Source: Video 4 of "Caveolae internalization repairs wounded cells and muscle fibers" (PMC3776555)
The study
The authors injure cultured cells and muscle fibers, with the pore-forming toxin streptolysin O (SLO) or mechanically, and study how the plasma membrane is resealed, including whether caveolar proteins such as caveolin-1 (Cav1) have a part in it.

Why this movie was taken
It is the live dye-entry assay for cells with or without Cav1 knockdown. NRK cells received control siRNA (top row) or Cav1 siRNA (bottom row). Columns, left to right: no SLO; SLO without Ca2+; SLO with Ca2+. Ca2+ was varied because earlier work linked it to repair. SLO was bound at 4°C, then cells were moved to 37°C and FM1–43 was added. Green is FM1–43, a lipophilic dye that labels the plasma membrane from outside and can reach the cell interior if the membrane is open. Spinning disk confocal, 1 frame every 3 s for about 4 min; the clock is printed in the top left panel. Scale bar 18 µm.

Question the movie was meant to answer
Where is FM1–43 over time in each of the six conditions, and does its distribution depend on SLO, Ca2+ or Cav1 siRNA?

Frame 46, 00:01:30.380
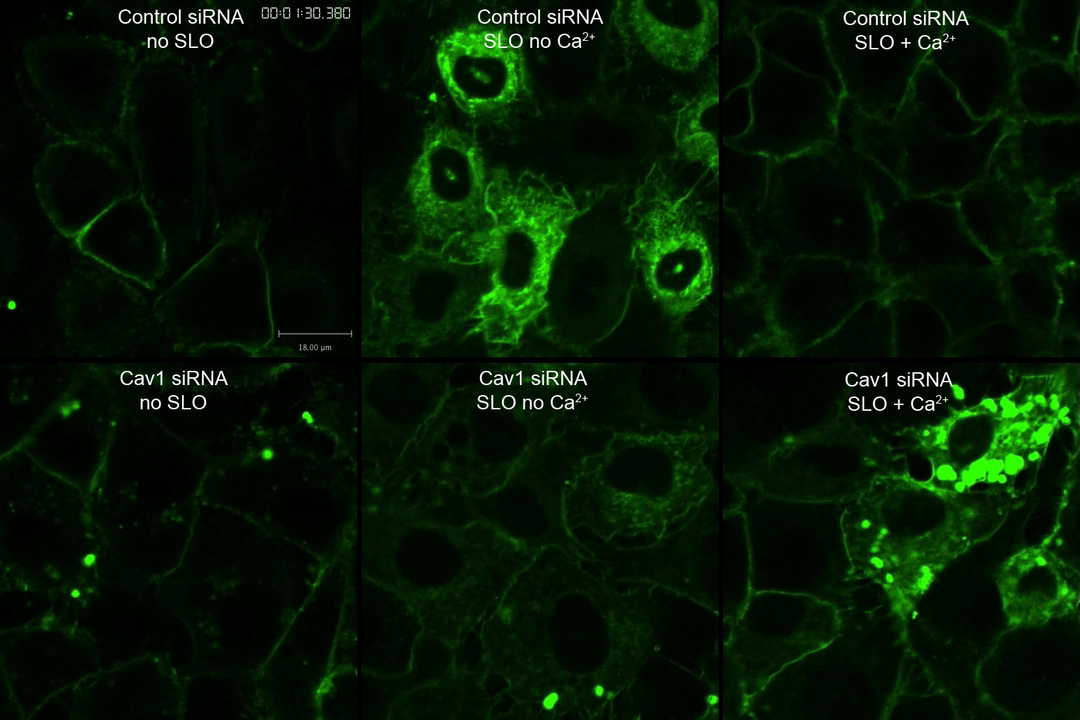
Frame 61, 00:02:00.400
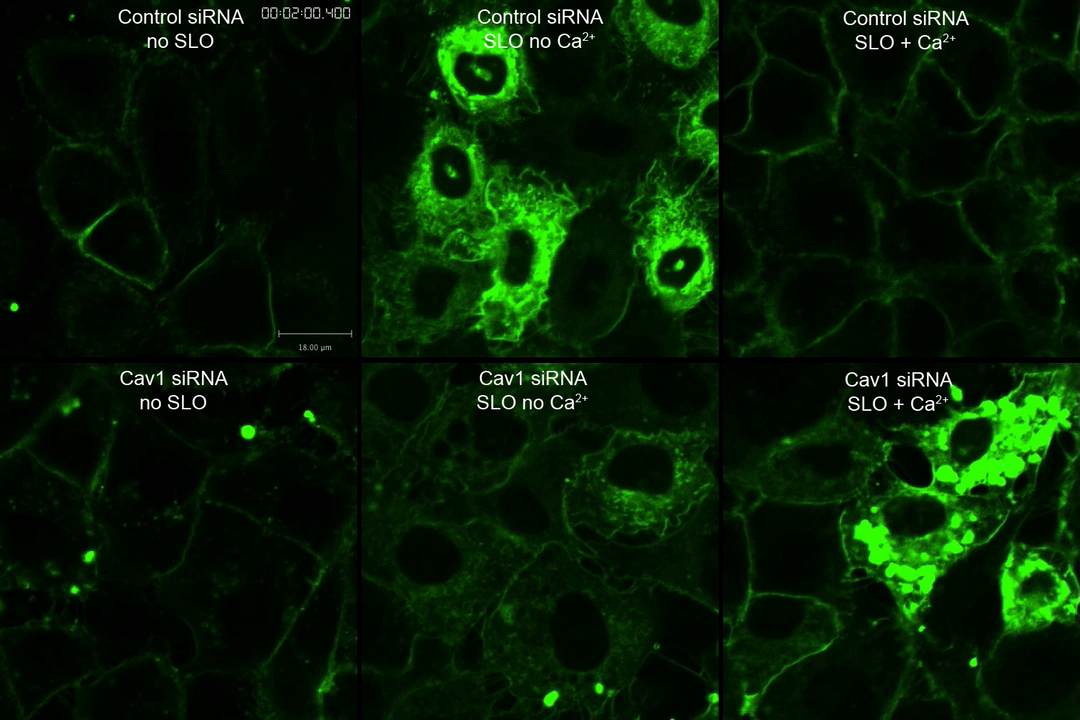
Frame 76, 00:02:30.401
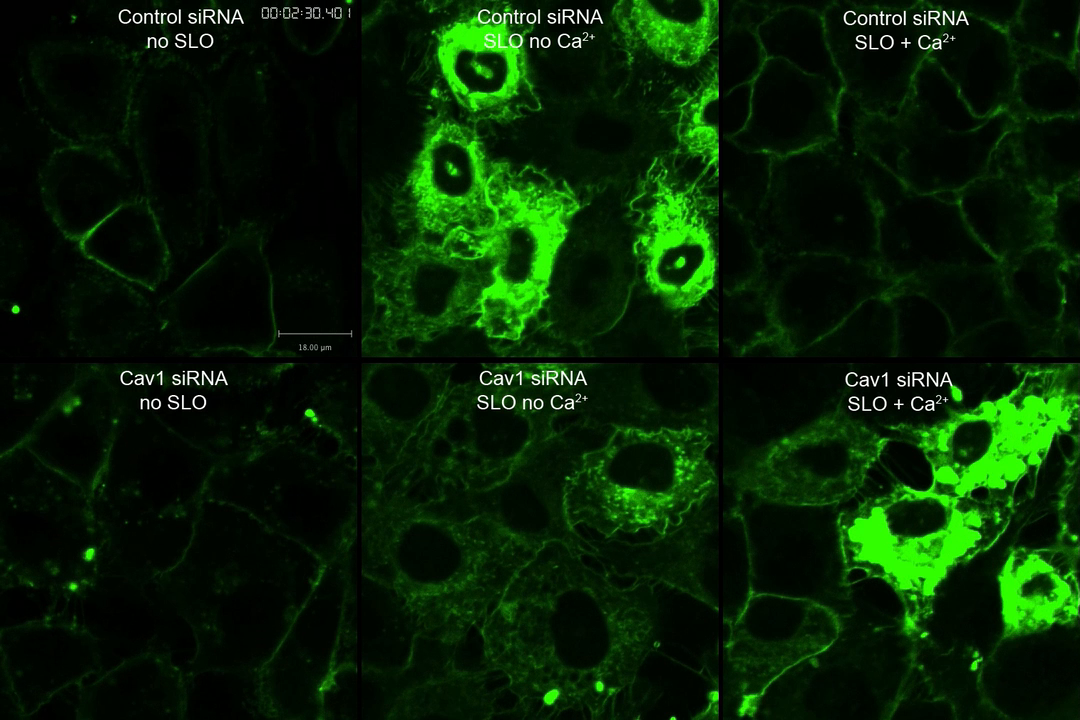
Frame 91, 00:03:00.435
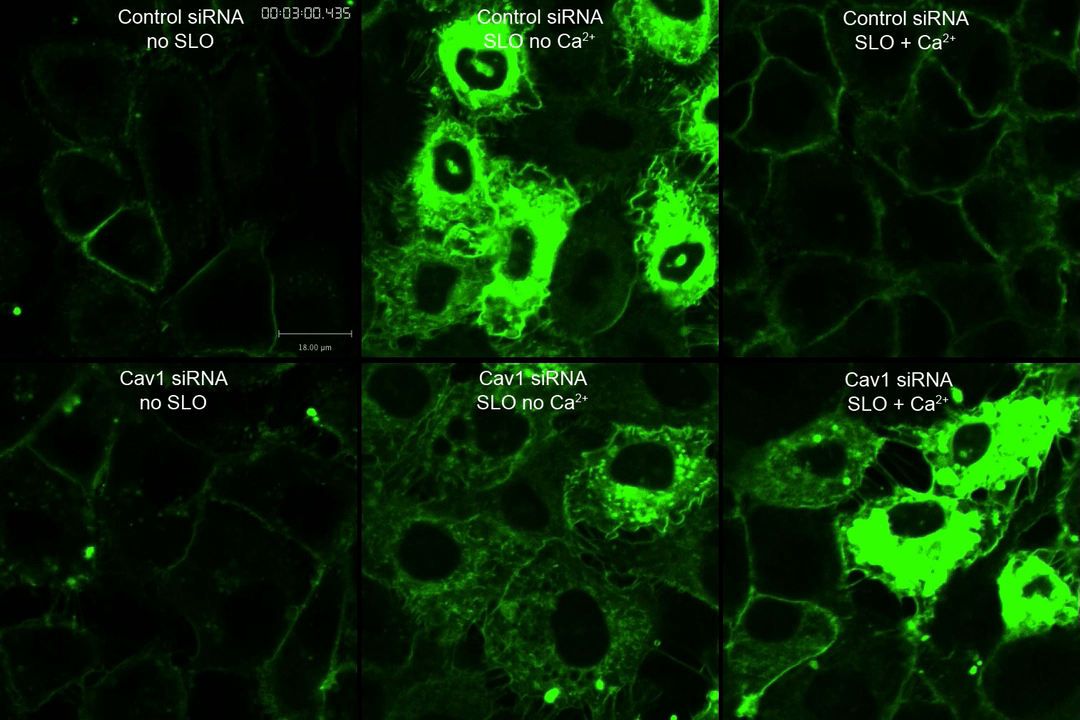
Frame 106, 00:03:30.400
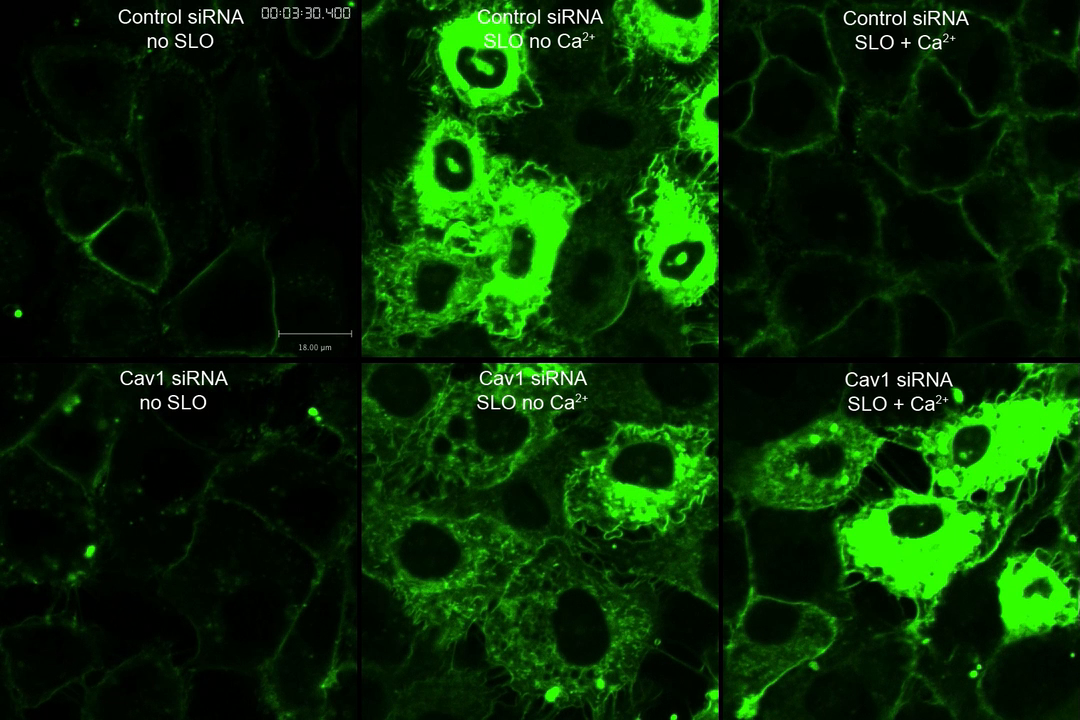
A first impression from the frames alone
After knockdown, Ca2+ goes with heavier dye entry in several cells, the reverse of controls. In controls Ca2+ accompanies exclusion. In Cav1-depleted fields the heaviest and fastest loading is in the panel with Ca2+: three cells saturate, while cells without Ca2+ stain slowly. Loss of repair alone predicts equal loading with and without Ca2+. Heavier loading suggests Ca2+ does added harm when resealing fails, for example through contraction, calpain or phospholipase activity, or that Ca2+-driven exocytosis adds dye-accessible membrane. Different pore loads between single fields are a serious alternative, since other cells in the Ca2+ panel stay dark.

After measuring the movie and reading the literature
Heavy staining with calcium reflects three unusual cells
In the one knockdown field shown with calcium, three of nine measured cells fill with dye sooner and more brightly than any of eight cells without calcium, but fewer cells fill at all, and the paper's pooled data run the opposite way, so this field does not show that calcium adds harm.

What cannot be tested comes first. The proposal that Ca2+ adds harm needs bound toxin and Cav1 level per cell, several fields, and inhibitors. The movie has one field per condition and none of these.

Streptolysin O opens pores. Normal NRK cells with Ca2+ stay dark inside; here 0 of 6 measured pass grey level 50. After Cav1 knockdown, 3 of 9 measured cells with Ca2+ saturate. They pass level 50 at frames 28-45, before any of 8 cells without Ca2+ (first at frame 63), and this order held in 60 of 60 ROI variants. Clipped area is 14.5% against 1.7%, and clipping hides part of the difference. That much of the first reader's sight is right.

It is not a property of the panel. Of the other six +Ca2+ cells two load slowly and four stay low. Only 5 of 9 pass level 50, against 7 of 8 without Ca2+. The mean is higher with Ca2+ and the median lower, and per-cell loading does not differ (p=0.89), so this field supports neither direction for the typical cell. Spread in end level is wider with Ca2+ (p=0.048) but not in fold (p=0.22). By mean, control cells without Ca2+ load most.

The paper answers the population question. Fig 6C plots about 3.3-fold for Cav1 siRNA with Ca2+ and 7-fold without. Fig 6B appears to show the same +Ca2+ field, rotated, beside another no-Ca2+ field that loads heavily. Pairing a heavy field with a slow one made the impression. PI counts agree that Ca2+ does not raise entry after caveolin loss: equal after beads, lower with Ca2+ after Cav3 siRNA. Cav1 knockout fibroblasts also keep partial Ca2+-dependent repair.

Incomplete repair plus uneven injury fits a field of full, leaky and dark cells, but that is inference. Dark cells may never have been opened: 1 of 8 knockdown and 2 of 8 control cells without Ca2+ also stay below level 50.

By eye, dye in the filling +Ca2+ cells first marks round bodies and gaps open beside them. Contraction after SLO and ER vacuoles after a related toxin are published. But texture at matched loading overlapped between conditions, so a distinct Ca2+-dependent compartment is not shown.

Verdict: sight partly confirmed, reading not supported, and the comparison is already plotted in the source with the opposite order.

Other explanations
1. Ca2+ does added harm when resealing fails (contraction, calpain, phospholipase): about 5% as a population rule, about 15% as a contribution within non-resealing cells. Its test, flux at matched bound SLO with inhibitors, cannot be run. For: 3 of 9 cells load fastest and gaps open beside them (seen, not measured); SLO-driven Ca2+ contraction that tears cells is published. Against: Fig 6C has the reverse order; PI after glass beads in Cav1 siRNA cells is about 19% with and 21% without Ca2+ (Fig 8D); Cav3 siRNA myotubes about 26% vs 87% (Fig 10E); blocking myosin did not reduce SLO lysis.
2. Ca2+-driven exocytosis or vesicle fusion adds dye-holding membrane: about 10-15% as a contribution. For: round bright bodies seen by eye in the loading +Ca2+ cells; Ca2+ raises lysosomal secretion after SLO in C2C12 cells (Fig 9E). Against: texture at matched cell mean did NOT separate the conditions. At cell mean 45, CV was 0.50-0.83 in 5 +Ca2+ cells, 0.28-0.86 in 7 no-Ca2+ knockdown cells (the top value may include debris) and 0.49-0.84 in 6 control no-Ca2+ cells. No vesicle marker.
3. Different SLO load or Cav1 level between fields or cells: untestable here, part of the best explanation; the two no-Ca2+ fields differ strongly.
4. Display artefact: clipping cannot create the difference; start means are similar (11.5, 10.3). Different raw scaling cannot be excluded, but would not make neighbours in one panel differ.

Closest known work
Nearest: PMC3776555 (source, opened): same experiment, pooled order reversed. Nearest outside it: PMC7725609 (opened): Cav1 knockout MEFs with SLO; without Ca2+ 88.2% (KO) and 84.7% (WT) have high PI, with Ca2+ KO cells still repair but less well, with intermediate-PI cells. Same: partial Ca2+-dependent repair without Cav1. Differs: cell type, PI, flow cytometry. PMC3931818 (opened): SLO with Ca2+ causes contraction and self-inflicted tearing; blocking myosin did not help; no caveolin loss. PMC6669444 (opened): perfringolysin O, Ca2+-dependent actomyosin structures and ER vacuoles; PI slightly higher without Ca2+. PMC11387490 (opened): SEPT7 depletion with LLO, tested with and without Ca2+. PMC10667805 (opened): more FM dye after SLO when Rab5DN blocks repair. PMC6203718 (search summary only): Ca2+-free conditions raise cytolysin lysis. What is left as new: nothing established; only the unexplained early saturation of 3 of 9 cells in one field.

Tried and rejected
My own first reading, that the typical +Ca2+ cell takes up less dye: weakened, since per-cell end and fold do not differ (p=0.89). Texture as evidence for special +Ca2+ compartments: came out against. Bright-body counts at matched panel mean were inconsistent (21 vs 8 and 8 at level 40; 13 vs 12 and 30 at level 60), single-body size did not grow (median diameter about 6-8 px), and CV at matched cell mean overlapped. Bleaching or focus loss: no-SLO panels only decline slightly. Clipping as cause: rejected, it works the other way. The titles and summaries returned by searches showed no paper with more dye entry with Ca2+ than without in repair-deficient cells; this is a limited search.

